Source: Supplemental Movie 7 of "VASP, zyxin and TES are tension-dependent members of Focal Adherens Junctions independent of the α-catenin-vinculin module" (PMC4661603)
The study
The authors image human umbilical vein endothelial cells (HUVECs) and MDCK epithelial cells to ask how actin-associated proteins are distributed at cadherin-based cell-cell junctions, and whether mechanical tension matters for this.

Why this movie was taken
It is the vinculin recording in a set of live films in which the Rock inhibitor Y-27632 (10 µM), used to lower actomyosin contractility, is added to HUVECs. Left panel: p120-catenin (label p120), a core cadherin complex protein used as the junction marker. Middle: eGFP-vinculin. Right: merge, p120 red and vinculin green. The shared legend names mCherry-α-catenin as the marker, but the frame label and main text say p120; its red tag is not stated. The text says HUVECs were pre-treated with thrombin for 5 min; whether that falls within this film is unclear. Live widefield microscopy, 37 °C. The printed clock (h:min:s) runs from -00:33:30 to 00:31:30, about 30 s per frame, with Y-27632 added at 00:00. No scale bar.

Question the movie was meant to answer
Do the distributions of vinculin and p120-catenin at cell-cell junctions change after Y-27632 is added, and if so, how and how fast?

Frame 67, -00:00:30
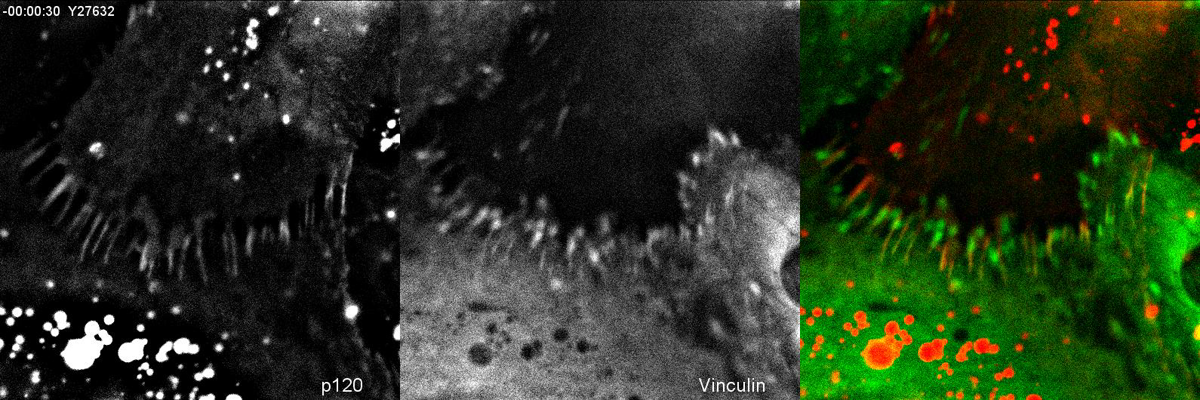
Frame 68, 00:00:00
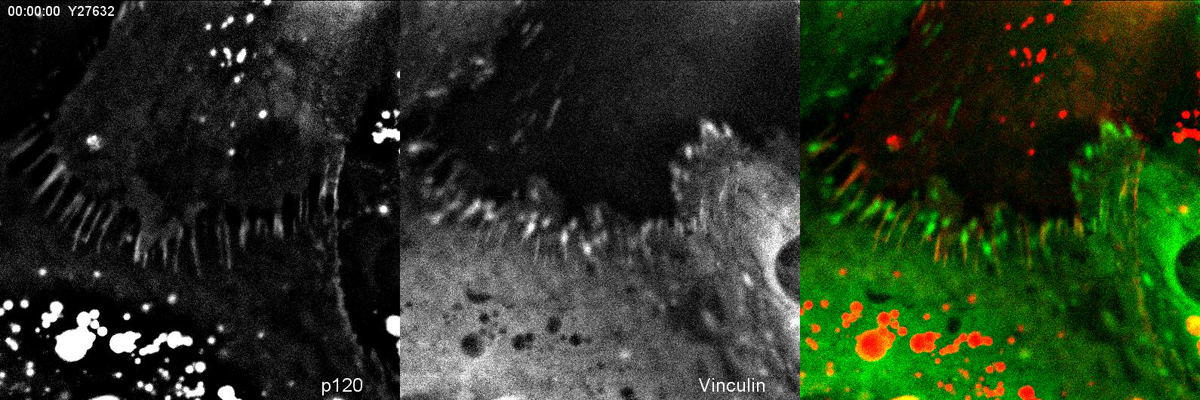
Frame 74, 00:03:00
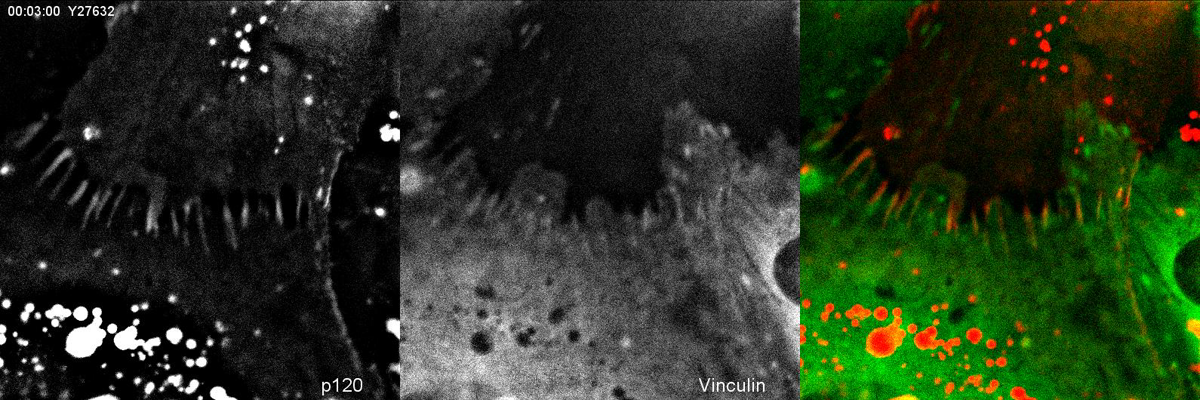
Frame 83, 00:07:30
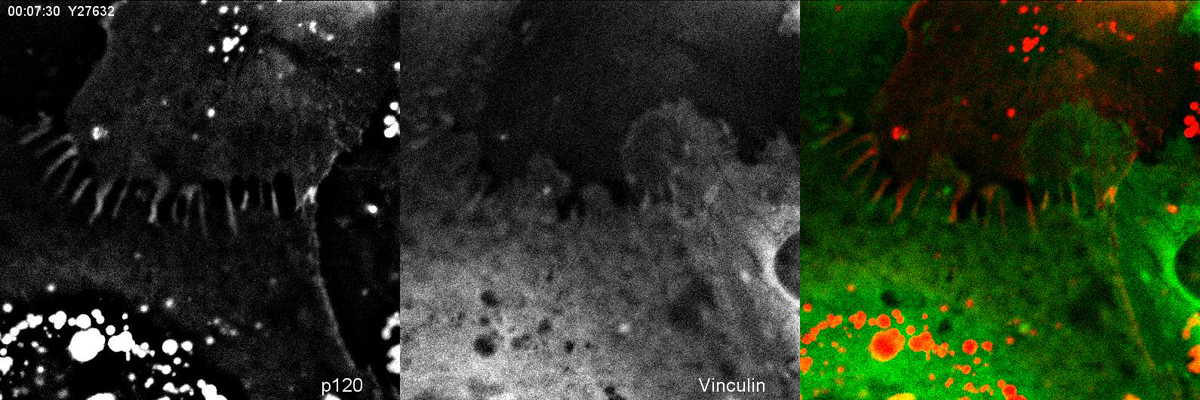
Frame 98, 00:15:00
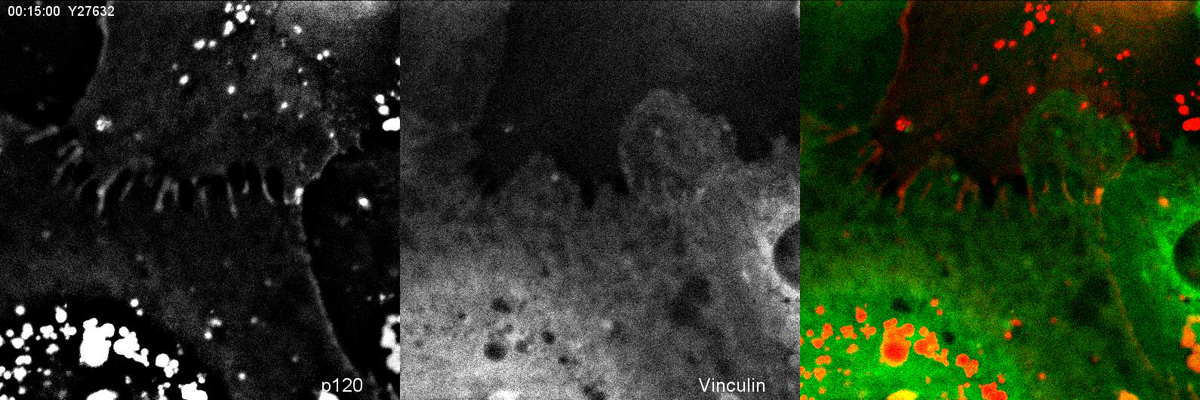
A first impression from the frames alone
Vinculin loss and junction recoil come within minutes of Rock inhibition, but the comb order outlasts both by about ten minutes. Seen: vinculin clusters fade mostly within 3 min and the p120 row slides back toward the central cell from the first minute, while the fingers stay sharp, parallel and perpendicular. Clear shortening and joining come mainly after about 13 min. Known: vinculin at cadherin junctions depends on actomyosin pull. Inference: the perpendicular pattern is not simply a readout of current load or vinculin. Cadherin clusters may keep a structural memory through residual actin bundles, slow cadherin turnover or membrane folds.

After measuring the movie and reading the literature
Some junction fingers keep direction after vinculin leaves
When Rock-driven contraction is blocked in endothelial cells, the force-linked protein vinculin leaves one cell border within minutes, while about half of the finger-shaped contacts followed there (4 of 8) still point the same way at 12 minutes although most have shortened; none of three related films shows the same delay.

First the limits. This is one border in one movie. There is no actin label, tension sensor, gap marker or vehicle control, and none of three other Y-27632 films shows the same delay. Cause is untested.

An endothelial border under pull carries finger-like cadherin contacts set across it and loaded with vinculin. Does their arrangement outlive the vinculin? In part. Vinculin contrast falls by half in 1.5 min and three quarters in 4 min, while a cell-body control does not fall. The p120 row, creeping outward before the drug, withdraws at about 6 px/min for 3 min, after removal of a single 6.6-pixel jump of the whole field at the drug frame. At 12 min, 4 of 8 tracked fingers still lie within 10 degrees of their 3-min angle; only 2 of 8 do so throughout to 18 min. Population order stays near 0.8 to 13 min, then falls to about 0.7, but this gauge has little range and a second one declines sooner.

The first reader's later claim fails: fingers do not wait 13 min to shorten. From 3 to 12 min, 6 of 8 shorten by 25-45%. The other four fingers turn by 11-21 degrees by 12 min. The arrangement decays gradually and unevenly.

The related films disagree. With zyxin, the junction's perpendicular extent nearly halves by 2 min while zyxin is still punctate, but teeth return by 8-10 min. With VASP, fingers on one border are gone by eye within 1-4 min, though my measure there, badly placed, did not show it. With TES, by eye, parallel strands newly emerge at 8-13 min between opening dark gaps and outlast junctional TES.

A geometric reading is possible: adhesions left between gaps are bridges, whose direction the gaps set. Dark patches beside the fingers do grow after the drug. Yet gap contact did not predict which of the eight fingers kept its angle, some patches hold a neighbour's lamella, and the zyxin teeth return without a row of gaps. I hold this at about 0.4, slow relaxation under residual load at 0.3, and structural memory at 0.15.

The source paper already plots prompt vinculin loss with p120 kept and says junctions remodel into FAJs without vinculin recruitment. Millan 2010 reports that Y-27632 turns discontinuous junctions linear in fixed HUVECs. What is left is a time order at one border. The decisive test: mark gaps with extracellular dye, follow actin and VE-cadherin, and compare fingers beside gaps with fingers on closed borders, with vehicle and blebbistatin controls.

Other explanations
1. Slow relaxation with residual load. FOR: gradual shortening in 6 of 8, slow recoil tail, incomplete inhibition possible. AGAINST: zyxin-movie extent nearly halves within 2 min. 0.3. 2. Structural memory (residual actin, slow cadherin turnover, folds), the first reader's idea. FOR: direction outlasts vinculin in 4 of 8; zyxin-movie teeth return in place or nearby. AGAINST: early loss of extent in the zyxin movie, and by eye in the VASP movie; turnover and actin not imaged. 0.15. 3. Measurement effect: weak S range, threshold joining, small n, hand-picked fingers. AGAINST: aligned fingers are visible by eye at 6-10 min. 0.1. 4. Medium addition rather than drug: the field jump shows handling at 0 min and there is no vehicle control; it could add to first-minute recoil but does not explain direction outlasting vinculin. 0.05.

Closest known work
Nearest: PMC4661603, the source (opened): same movie; prompt vinculin loss with p120 kept is plotted, and it states that linear junctions still remodel into FAJs without vinculin recruitment; finger direction is not timed. PMC2845098 Millan 2010 (opened): Y-27632 reduces discontinuous junctions in TNF-treated HUVECs, VE-cadherin level kept; fixed endpoint, no time order against vinculin. PMC4947187 pacsin2 2016 (opened): an alpha-catenin plus Y-27632 movie is listed (not viewed); finger order against vinculin not described in passages read. PMC5219012 review (opened): vinculin marks pulled junctions and is absent from linear ones. Abstract only: PMC3215179, PMC13404086. PMC3308691, which I believe to be the 2012 FAJ paper, could not be opened, so novelty against its Y-27632 movie is unchecked. Left as new: only the time order vinculin, then direction, at one border.

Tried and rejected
Sato-ridge segmentation in a fixed window: orientation SD 20-65 deg even before drug, from texture and vesicles; replaced by DoG components with stage correction. Phase correlation for row motion: unstable after frame 80. Adhesion spot as stage reference: hopped between objects. VASP junction thickness: box spans several junctions; its numbers do not show the early flattening seen by eye. Vinculin inside the p120 mask: falls before drug, so band contrast was preferred. Gap fraction as predictor of angle (n=8): no clean relation, counts against the bridge account. 'Comb intact until 13 min': rejected, 6 of 8 fingers already 25-45% shorter at 12 min. 'Borders without gaps simply flatten': dropped, because zyxin-movie teeth returned by 8-10 min.

